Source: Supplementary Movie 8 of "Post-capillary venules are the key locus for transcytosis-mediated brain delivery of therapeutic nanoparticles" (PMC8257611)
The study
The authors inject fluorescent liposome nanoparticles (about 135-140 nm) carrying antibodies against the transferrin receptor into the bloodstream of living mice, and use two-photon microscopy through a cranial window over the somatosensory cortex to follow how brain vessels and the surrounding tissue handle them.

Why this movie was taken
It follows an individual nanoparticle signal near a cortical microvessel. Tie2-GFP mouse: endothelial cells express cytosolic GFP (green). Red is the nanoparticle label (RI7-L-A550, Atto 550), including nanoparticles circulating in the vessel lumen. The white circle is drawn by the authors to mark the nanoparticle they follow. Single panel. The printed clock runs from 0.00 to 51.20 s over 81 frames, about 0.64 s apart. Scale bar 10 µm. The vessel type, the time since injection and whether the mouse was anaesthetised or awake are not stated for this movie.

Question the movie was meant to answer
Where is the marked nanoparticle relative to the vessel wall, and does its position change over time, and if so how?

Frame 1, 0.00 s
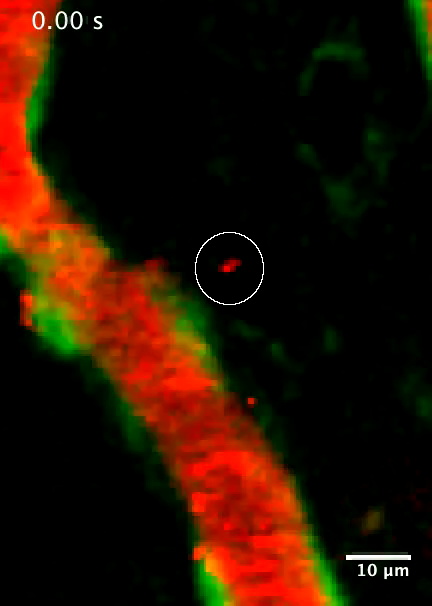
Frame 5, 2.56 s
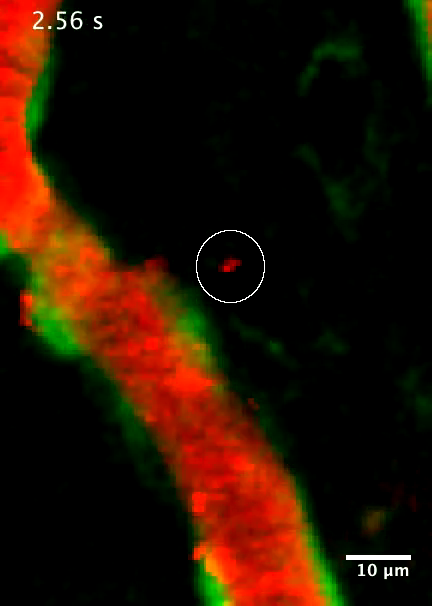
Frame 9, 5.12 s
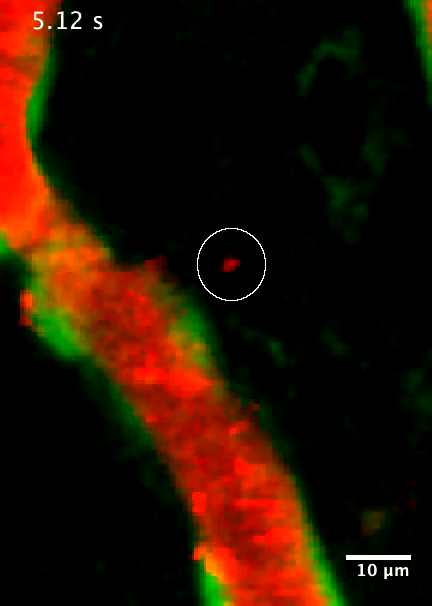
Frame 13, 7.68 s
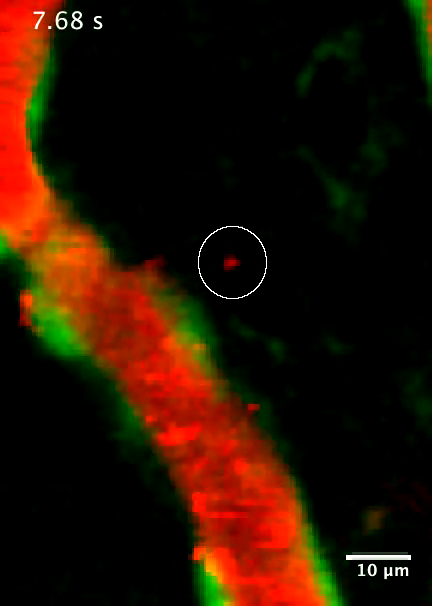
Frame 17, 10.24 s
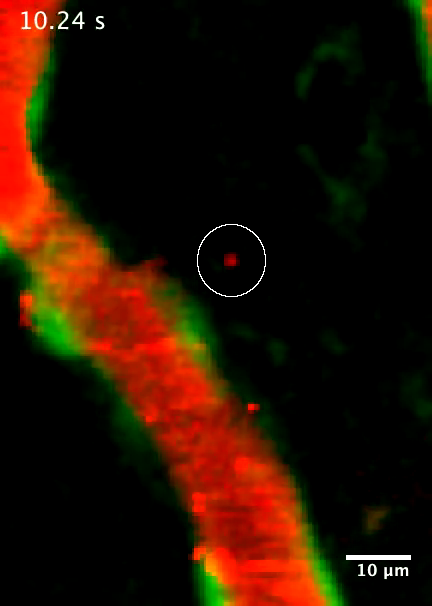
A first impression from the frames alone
A carrier outside the endothelium goes from near-immobile to sustained one-way travel. Seen: the signal shifts about 0.9 µm in the first 10 s, creeps at about 0.15-0.2 µm/s, travels at roughly 0.2-0.4 µm/s from about 18 s, nearly pauses around 34-36 s, and ends about 7 µm from its start with no clear reversal. Established: a free 135 nm particle in watery fluid would scatter by micrometres within seconds and reverse often. Inference: slow onset followed by bouts of movement suggests release from a tether or the start of motor transport of a loaded vesicle in an unlabelled perivascular cell. Slow guided fluid drift in an extracellular channel, or a crawling cell carrying the liposome, remains possible. The signal dims from about 20 s, so it may also be moving in depth, which would make the true speed higher.

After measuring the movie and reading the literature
Drug carrier follows a narrow one-way brain path
In one recording, one fluorescent drug carrier already outside a mouse brain vessel moved about 7 micrometres one way in 40 seconds along a narrow path, slowly at first and then faster; what moved it was not seen.

This rests on one particle in one movie, and its cause could not be tested: there is no cell label, depth record or inert tracer.

The carrier lies beyond the labelled endothelium from the first frame, about 7 µm in-plane from the nearest labelled edge, so its crossing is not seen. Over 39 s it moves 6.9 µm and ends 13-14 µm from the edge. Tissue landmarks shift less than 2 px, against 44 px for the carrier, so in-plane drift is not the cause.

The first reader missed that the movie was smoothed in time: each frame keeps about 85% of the one before. This hides jitter, delays apparent position and lets one bright frame hold the spot in place. I inverted the filter and tracked again. The slow start survives but is milder: about 0.11 µm/s over the first 9 s, peaking near 0.32 at about 17-25 s, then falling to 0.15. Constant speed through the same filter gave no such bend in 200 simulations. With modest added diffusion (0.02 µm²/s) it did in 35%, so the bend alone is not decisive. The reported pause at 34-36 s is not supported.

The stronger result is the shape of the motion. Along the path, squared displacement grows almost as time squared; sideways spread stays near 0.2-0.4 µm, much of it tracking error and below the 0.9 µm image block. Ten of ten successive block steps go forward, though single-frame steps scatter both ways. A free particle of this size in water should scatter by micrometres between frames (established physics). This one is therefore held, carried or tightly confined (inference).

I favour carriage by something moving, such as a vesicle in an unlabelled process or a migrating cell, at about even odds. Its speed lies within published astrocyte vesicle speeds and below axonal organelle speeds. Counting against it, in Movie 9 laser-released particles also move near the venule, and only 3 of 16 clearly moving tracks were straight. Drift through a sticky channel is a serious rival. Focal drift through a slanted object is not excluded: the scene changes slowly and a second red spot slides along the wall the other way. Tether release is not separately supported.

The paper prints this event in Fig. 6c as progress into the brain, without speed or step analysis in the parts read. In peer review the authors say single instances cannot separate diffusion from advection. What is new is a measured track for a reported movement, not an identified mechanism. Unfiltered volumetric recording with labelled glia and perivascular cells would decide.

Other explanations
Slow guided fluid drift or hindered creep in an extracellular channel, about 33%. For: movement near venules but not capillaries after laser release (Fig. 6d-e, Movie 9); the authors could not rule out advection. Against: flow alone would not suppress along-path diffusion, so a tight or sticky channel is needed as well.

Focal drift through an oblique red structure, about 10%. For: GFP pattern correlation falls to 0.86 over the movie, the vessel outline changes, GFP mean falls about 15%, and a second red spot shifts about 36 px along the wall in the opposite direction. Against: it needs a shallowly sloped structure, and landmarks change little during the track. No z-data to test it.

Random diffusion that happens to run one way, about 5%. For: a driftless walk looks one-way in about 9% of filtered simulations, and D = 0.1-0.3 gives such a run over 6 µm in 1.4-7%. Against: at D = 0.03, close to the no-drift estimate of 0.037 µm²/s, it occurred in 0 of 20,000; larger D conflicts with the small steps.

In-plane tissue drift, under 1%: landmarks move under 2 px during the track.

Filter-made slow start at constant speed, about 1-2%: simulation still gives 1.4 µm or more in 10 s against 0.86 observed. Steady drift plus diffusion as the source of the bend is not excluded (F reached in 35% of runs at D = 0.02).

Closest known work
PMC8257611 (opened): nearest. Same event in Fig. 6c and movement near venules reported. Left as new: measured speed profile, temporal filtering, and near-ballistic narrow track, for one particle.
PMC9608573 (opened, passages): review with overlapping authors; passages read repeat the venule route without post-exit motion analysis.
PMC3709730 (opened, passages): directional astrocyte vesicles at similar speeds in culture and slices; endogenous cargo, not a blood-delivered liposome.
PMC9718525 (opened, passages): organelles in cortical axons in vivo at 1-2.4 µm/s with pauses; faster.
PMC9223597 (opened, passages): amyloid masses move slowly, sometimes backwards, along penetrating vessels; surface-applied.
PMC6242982, PMC7979157 (abstracts only): particle tracking of pulsatile periarterial flow; arteries, not venules.
PMC10242443 (abstract only): nanoparticle tracking in hippocampal extracellular space.

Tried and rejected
Whole-field in-plane drift (landmarks under 2 px during the track; injected shift recovered). Bleaching as the cause of fading (reference puncta do not fade; weak control, two of three saturated). Filter seeded at frame 1 as the cause of the slow start (frame-1 fine noise only about 1.3 times later values; simulation fails to reproduce it). Late pause (one bright frame held by the filter). Shared cause with the second wall spot: velocity correlation -0.33 on smoothed tracks, significance not tested, and its track may join separate spots after about frame 55. Movie 9 tracks as a test of one-way motion: only 3 of 16 moving tracks were straight, which does not support generalising.

